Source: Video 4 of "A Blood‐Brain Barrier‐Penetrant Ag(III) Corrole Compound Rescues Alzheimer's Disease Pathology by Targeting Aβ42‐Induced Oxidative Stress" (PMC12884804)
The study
The authors make a silver(III) corrole carrying a morpholino group, (Mor-Cor)Ag(III), and compare it with the same kind of complex without that group, (Cor)Ag(III), in cultured rat neurons and astrocytes exposed to Aβ42 oligomers, and test (Mor-Cor)Ag(III) in mice.

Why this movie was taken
It is one of four calcium-imaging movies, one per condition: control, Aβ42, Aβ42 + (Mor-Cor)Ag(III), and Aβ42 + (Cor)Ag(III). By its file caption this is the last one (compound at 2 µM); nothing in the frames names the treatment. Cells are primary cortical neuron-astrocyte cultures from newborn Sprague-Dawley rats, used at day 11-12 and loaded with the calcium dye Fluo-4 (brighter when calcium rises). The single panel is in false colour, dark purple to yellow; the paper gives no colour key. Widefield fluorescence, 33 frames per second for about 2 min; the printed clock runs from 00:00 to 01:58, read as minutes:seconds. Scale bar 100 µm.

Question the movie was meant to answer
What calcium activity do cells show under Aβ42 with (Cor)Ag(III), and how does it compare with the other conditions?

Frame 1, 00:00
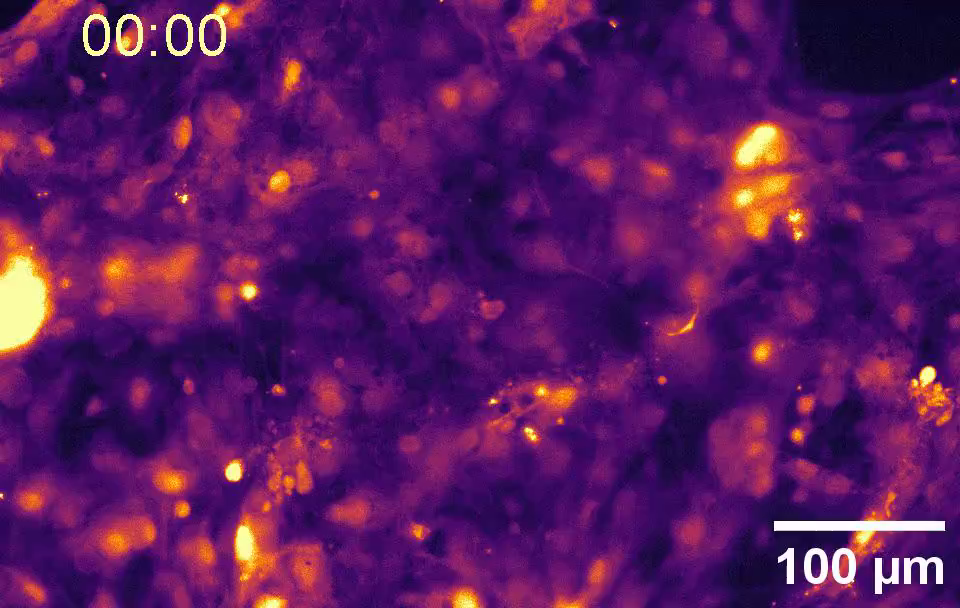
Cortical neurons and astrocytes from newborn rats share this dense layer, and Fluo-4 reports the calcium in their cytosol. In cultures of this age, neurons usually have working synapses: firing opens voltage-gated channels and NMDA receptors, calcium jumps within a fraction of a second, and pumps and exchangers clear it over seconds, often in many neurons together. Astrocytes mostly signal more slowly, by releasing calcium from the endoplasmic reticulum through IP3 receptors. In other work, Aβ42 oligomers disturb this balance through glutamate receptors, leaky membranes and internal stores, causing either overactivity or silence with raised resting calcium. By its caption, this movie asks what activity remains when (Cor)Ag(III), lacking the morpholino group, is present.

At the start the cells are very uneven: most rounded somata glow dimly over a hazy bed of processes and out-of-focus cells, while a few cells and clumps are saturated. Those could be calcium-overloaded or dying cells, but thickness and dye loading also raise Fluo-4 signal, so one frame cannot separate these from an active transient. Clusters of small bright granules along some cells suggest blebbing, fragmentation or dye trapped in organelles. Whether any cell is signalling must come from changes over time.

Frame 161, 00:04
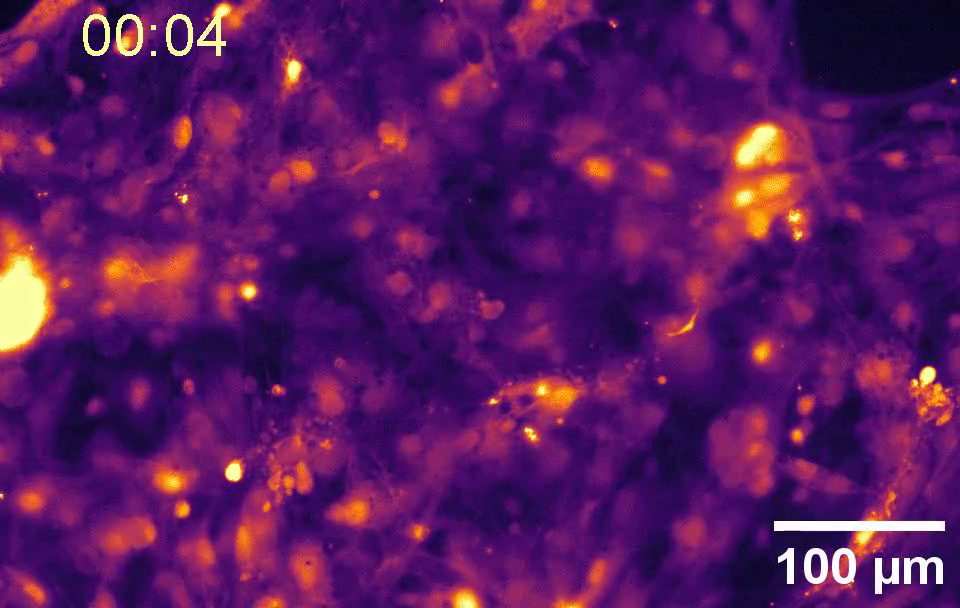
Individual cells are signalling, each on its own schedule rather than in a network-wide burst. One elongated cell near the lower edge was already high at the start and loses more than half of its Fluo-4 rise within about five seconds, so at least one of the saturated cells was in a transient, not permanently overloaded. A small branched cell near the top edge is rising at the start, reaches saturation within about a second and stays there. In a touching pair in the upper left, one soma declines while its neighbour rises and stays up. To their right a round soma brightens from about three seconds, together with a thin process, and a branched cell near the upper middle lights up late.

Rises lasting a second or more and spreading into processes fit astrocytes releasing stored calcium through IP3 receptors, with pumps then clearing it; slow neuronal bursts remain possible without a cell marker. The staggered pair could reflect cell-to-cell signalling or coincidence. The largest clumps and granules barely change, which favours calcium overload, thickness or trapped dye, but only weakly, because saturation could hide a signal there.

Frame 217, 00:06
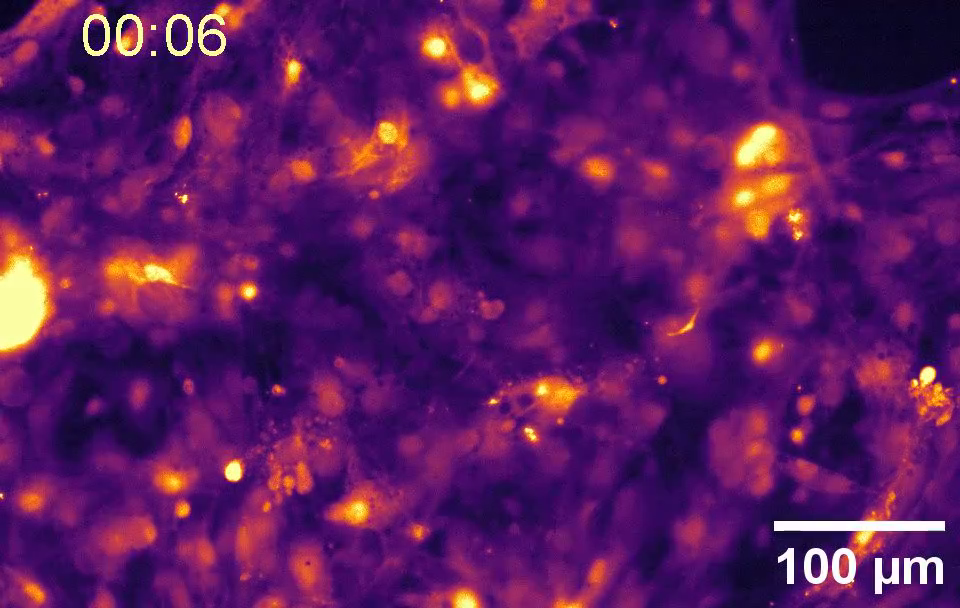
Several cells in the upper and left parts of the layer now raise calcium within a few seconds of one another, so the activity looks more clustered than before, though still not network-wide. The round soma that began earlier keeps climbing, and a bushy arbor below it brightens and spreads well beyond it. Two somata near the top edge follow from about 5 seconds: the branched junction and the strand between them show first, and each soma then fills in about one and a half seconds. The star-shaped cell farther left starts last and brightens along its centre in about a second. None has clearly begun to recover.

The arbor, the gradual climb and the process-first start strengthen the case for astrocytes releasing stored calcium through IP3 receptors, although the round soma could be a neuron lying on an astrocyte. The stagger might reflect shared glutamate or ATP signals. A single wave from the round soma to the top pair is less likely: it would cover about 60 µm in roughly a second or less, faster than the 9 to 23 µm per second measured in cultured astrocytes (PMC5640625), and dim cells between the responders stay quiet.

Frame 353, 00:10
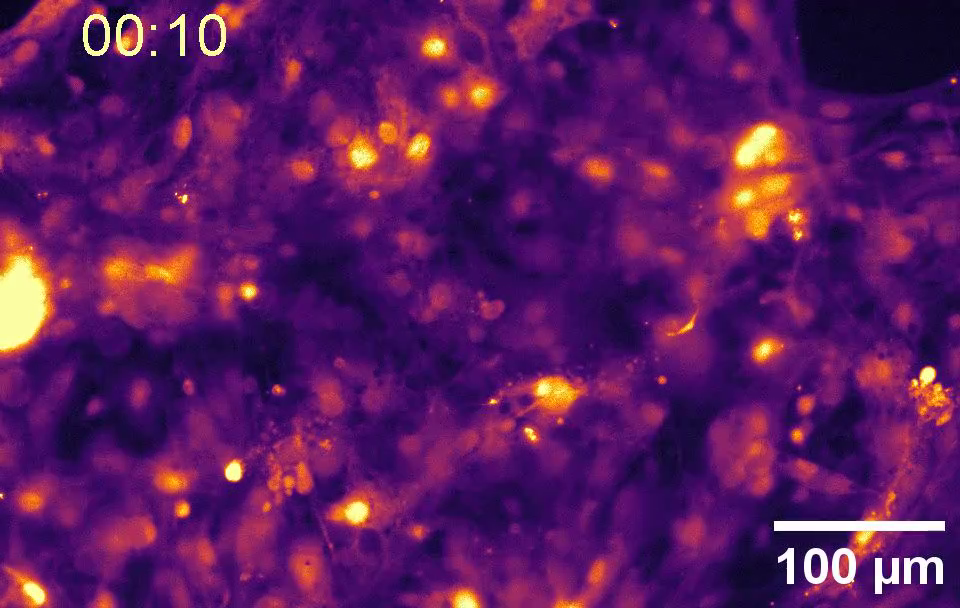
Calcium in the upper-left group moves from fine processes into cell bodies, as expected of astrocytes whose branches respond first; in mouse hippocampus, astrocyte signals likewise tend to run from distal processes to the soma over seconds (PMC11089000). The bushy arbor is bright at the start. A soma on its left flank fills over two to three seconds, and one on its right follows about a second later, roughly 40 µm away. Both stay high while the arbor and the round soma between them fade, so the arbor more likely belongs to these flanking cells than to the round soma. Thin processes have much membrane per volume, so IP3-driven release or entry there probably shows early and clears quickly, while somata and nuclei, with less surface for extrusion, recover more slowly.

Recovery has begun elsewhere: the lower top-edge soma peaks and then dims, and the star-shaped cell loses its bright core, back to the haze that was there before. Calcium clearance therefore works in these cells. A lower-left soma that had been climbing for several seconds saturates, a lower-middle soma builds more slowly, and a cell at the lower-left corner rises separately. Most others stay quiet, so signalling remains local.

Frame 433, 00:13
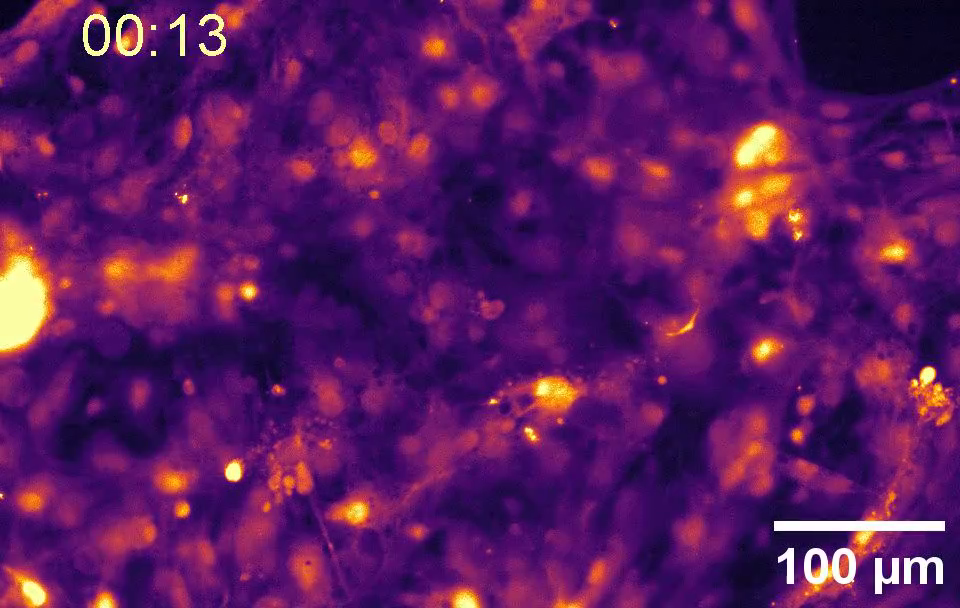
The upper-left group is now clearing its calcium, while new transients begin in cells far from it. The two flanking somata, which took two to three seconds to fill, fade smoothly. The right one loses about two thirds of its rise and drops almost to the level of the round soma between them; the left, brighter and slower, has lost roughly a third. Two somata nearer the top edge decline alongside them. Quiet cells around the group change far less, so bleaching or focus drift does not explain the fall. Slow decay after a quicker rise suggests release or entry followed by uptake into the endoplasmic reticulum and extrusion at the plasma membrane.

Near the right edge, a quiet cell rises over two to three seconds and stays high; a cell at the bottom left climbs over a similar time, and a broad, hazy cell near the top brightens later. Their distance and stagger favour independent events over a spreading wave. Recovery over several seconds can also follow a neuronal burst, so the astrocyte assignment of the compact flanking somata is not secure.

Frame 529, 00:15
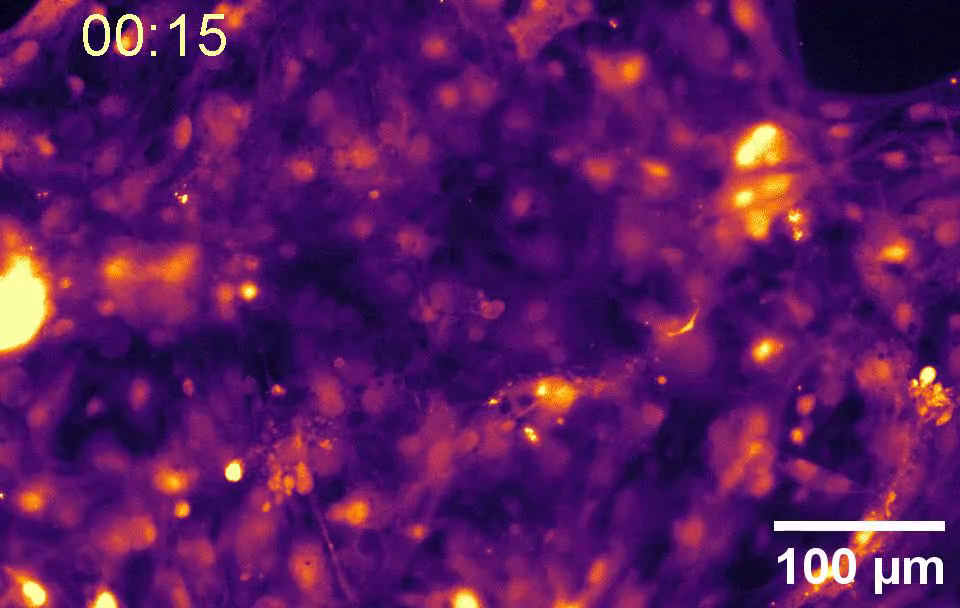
The upper-left group goes on clearing its calcium, while a separate cell near the top runs through the early part of its own transient. Both flanking somata and the two nearer the top edge sink toward the dim range of their neighbours, after about five to eight seconds above half of their peak, so these cells keep working uptake and extrusion.

The hazy cell near the top first brightens across a broad area; calcium then concentrates over about two seconds in a compact spot on its right, probably the soma, about a second behind. This repeats the process-to-soma order seen in the upper-left group and favours an astrocyte using IP3-driven release, although a neuron lying over its arbor could look the same.

In the lower middle, a bright soma dims slightly as a granular process on its right lights up late. That could be local calcium entry or release in its branch, or a neighbour's process. The rest stay quiet, so activity is still sparse and asynchronous.

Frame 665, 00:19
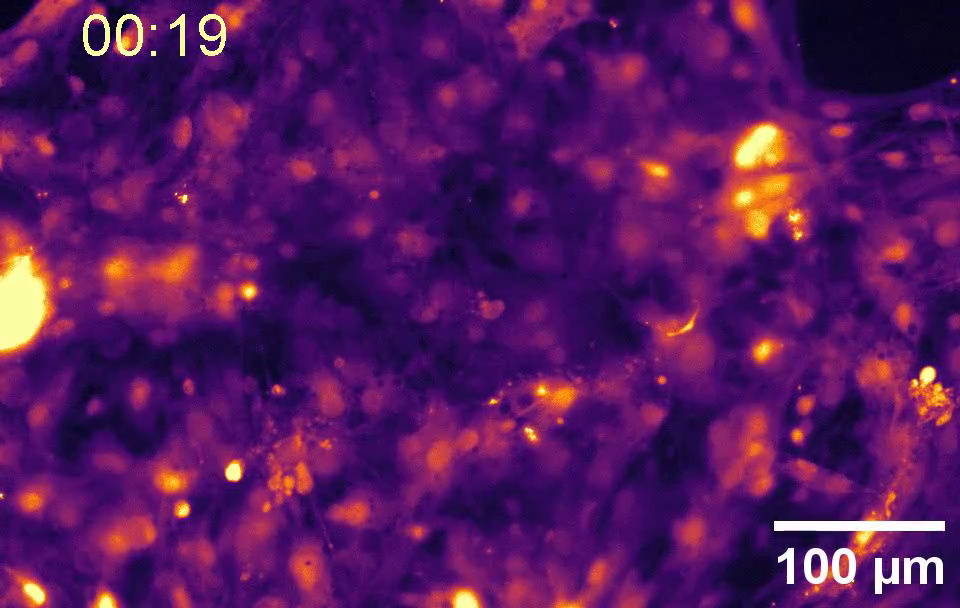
Calcium clearance now dominates: cells that fired over the last several seconds are recovering, and few strong new transients replace them. The hazy cell near the top loses about half of the compact calcium rise in its probable soma over about four seconds. The right-edge cell that rose around 12 seconds has fallen by about as much, giving it roughly eight seconds above half of its peak. Uptake into the endoplasmic reticulum and extrusion at the plasma membrane therefore still work in these widely separated cells.

In the lower middle, the bright soma and the granular process on its right both fade, which fits one cell recovering but does not prove they are connected. A broad cell to their lower left brightens modestly, perhaps a weak, slow astrocytic release. The lower lobe of the upper-right clump brightens slowly, so that clump probably includes a cell able to signal; its saturated part could hide any change. A small round body in the lower left also climbs toward saturation. With no network-wide burst so far, activity remains sparse; whether that reflects the treatment requires the other movies.

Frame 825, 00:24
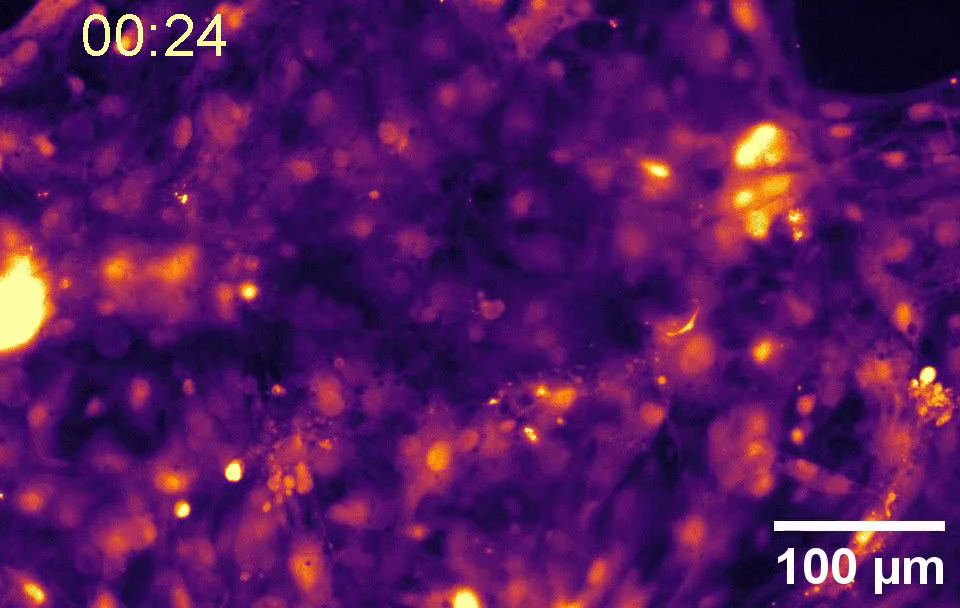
Two cells now build calcium slowly, over roughly ten seconds rather than the one to three seen earlier. The broad cell in the lower middle, whose rise seemed weak before, keeps climbing until its compact soma stands out from the surrounding glow. To its right, a large rounded soma fills just as smoothly and is still rising, while the bright curved process touching it barely changes, so the two may not belong to the same cell. Such gradual rises fit astrocytes, with IP3-driven release or slow entry outpacing clearance. A neuron summing repeated spikes could also produce a ramp, though no steps are apparent.

The round soma of the upper-left group answers a second time, about 15 seconds after its first peak and more weakly. A granular process beside it lights up from about 22.5 seconds, and the soma starts to fill about a second later. This branch-first order suggests that the two belong to one cell, whose stores or input recover within that time. An elongated cell near the saturated clump keeps brightening. Meanwhile the right-edge cell and others along the lower left lose calcium. Onsets thus continue as other cells recover: activity stays sparse and asynchronous, with no network burst.

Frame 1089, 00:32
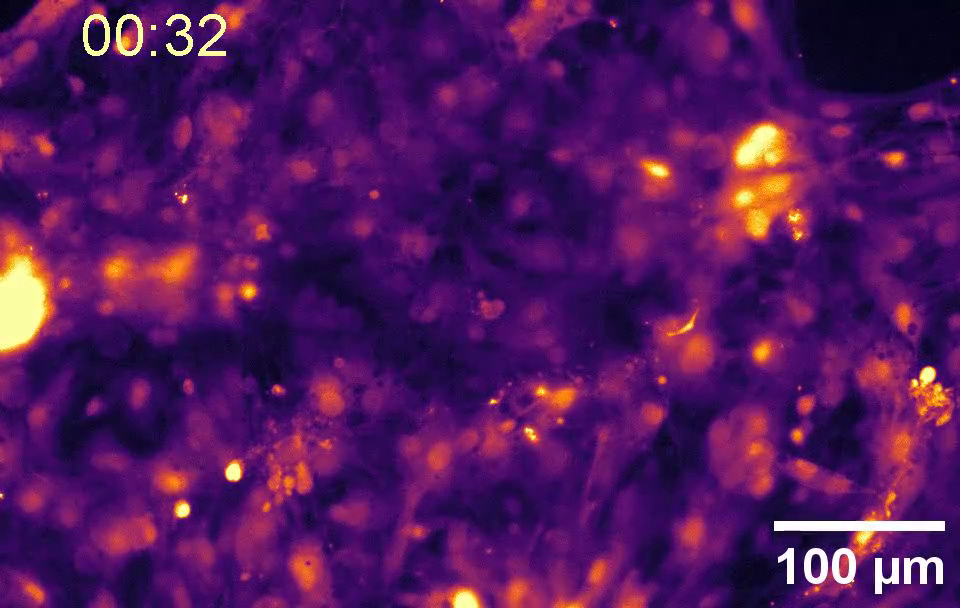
The two slow calcium ramps now part ways: the lower-middle soma clears, while the large rounded soma to its right stays raised. The first holds near its peak for about two seconds, then fades over the next several. As it fades, a long process below it starts to brighten from about 29 seconds, which could be delayed spread out of the cell or a separate neighbour. The second soma peaks near 29 seconds and has lost only a little since. These slow rises and plateaus suggest release or entry continuing against uptake and extrusion, which fits astrocytes better than a brief neuronal burst, though no marker settles it.

Between them, a thin, spindle-like process lights up from about 26 seconds at its upper end and, some three to four seconds later, about 30 µm farther down. That is roughly 9 µm per second, within the range measured for waves in cultured astrocytes (PMC5640625). A wave from either soma is not evident. A small cell near the right edge rises gradually from about 25 seconds and is still climbing, and a compact cell on the left starts near 30 seconds. The upper-left round soma returns to baseline. Onsets remain scattered, with no network burst.

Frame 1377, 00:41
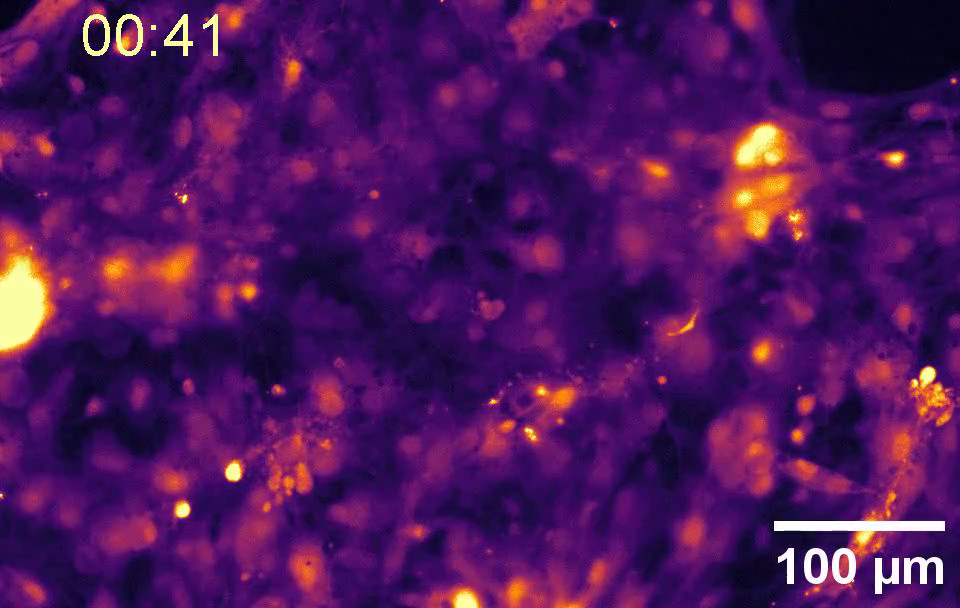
The large rounded soma now clears its calcium, so its long plateau was a slow transient rather than overload. It fades steadily over about nine seconds to little more than a hazy disc. The curved process touching it dims only slightly, which strengthens the view that they are separate cells. The thin spindle-like process and a small soma to its right also lose their signal, and the elongated cell beside the saturated clump dims gradually. The long process below the lower-middle soma peaks near 38 seconds, more than ten seconds after that soma, and then clears quickly. The compact cell on the left peaks by 34 seconds and largely recovers. Slow uptake and extrusion still restore low calcium here.

The small branched cell near the top, which was saturated in the first seconds, fires again: it rises from about 33 seconds and peaks near 39, its short processes showing around the soma. In the centre, a cell brightens diffusely from about 35 seconds, then concentrates calcium in a compact soma that is still climbing at 41. That slow order fits astrocytic store release, though a neuron remains possible. The small right-edge cell reaches a plateau and stays high. Activity remains local, with no network burst.

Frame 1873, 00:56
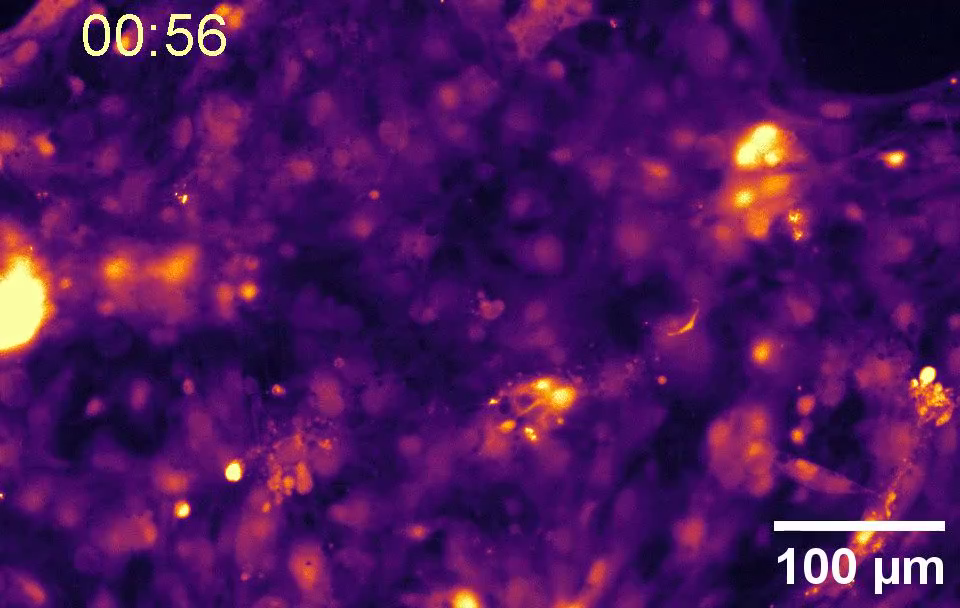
Calcium clearance dominates most of this interval, then one lower-middle cell starts a strong new transient at its very end. Its soma brightens slightly up to about 50 seconds and levels off. From about 55.3 seconds the branches curving around a dark rounded gap and the adjoining side of the soma jump together; the far side of the soma has barely followed by 56. A small rise followed by a fast, branch-side one fits IP3-driven store release that amplifies itself once calcium sensitizes the receptors, probably in an astrocyte; a neuronal burst remains possible. The bright granules below it show no change yet.

Elsewhere, the small branched cell near the top recovers by about 50 seconds, and the central soma holds a plateau until about 50 before fading. A thin process near the saturated clump at the left edge lights up along its middle at about 43 seconds, and the signal moves to its upper end by 47, roughly 20 µm at about 7 µm per second, suggesting a slow wave confined to a branch. The upper-left round soma fires a third time near 52 seconds, again after its granular branch and more weakly.

The lower lobe of the upper-right clump loses calcium from about 42 seconds. The resting glow of most of the layer has also drifted down by about a sixth since the start, through bleaching, lower resting calcium or both. There is still no network burst.

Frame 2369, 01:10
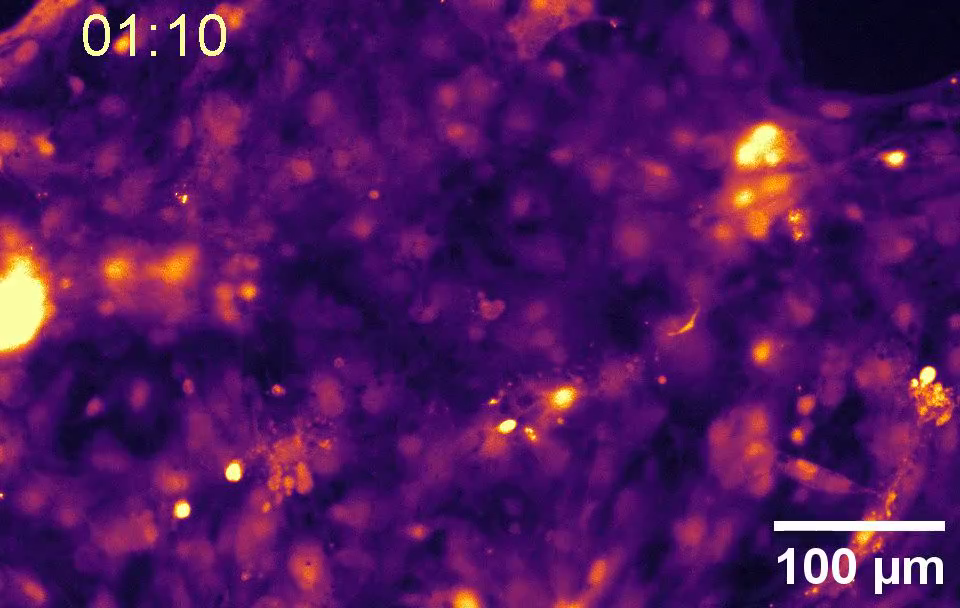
The lower-middle cell carries its calcium rise through to a peak and then clears it. Its soma saturates almost at once and stays so until about 62 seconds, while a broad process about 50 µm away on its lower left lags by about two seconds and peaks near 61. At about 25 µm per second, that lag fits a fast calcium wave carried along an astrocyte by IP3 receptors, although a coupled neighbour could also respond. A granular process on the soma's right peaks near 59. The branches then fade over several seconds and the soma more slowly, still raised at 70, consistent with processes having more membrane per volume for extrusion.

A small oval body between them keeps rising after the branches have peaked, until about 66 seconds, and stays high. It is probably a small cell or swollen compartment with slow clearance.

Nearby thin processes light up around 58 to 61 seconds, among them the spindle-like process active near 29, perhaps responding to released ATP or glutamate. The central soma finishes clearing, and a small upper-middle cell climbs from about 66 to 70 seconds. Activity remains local, with no network burst.

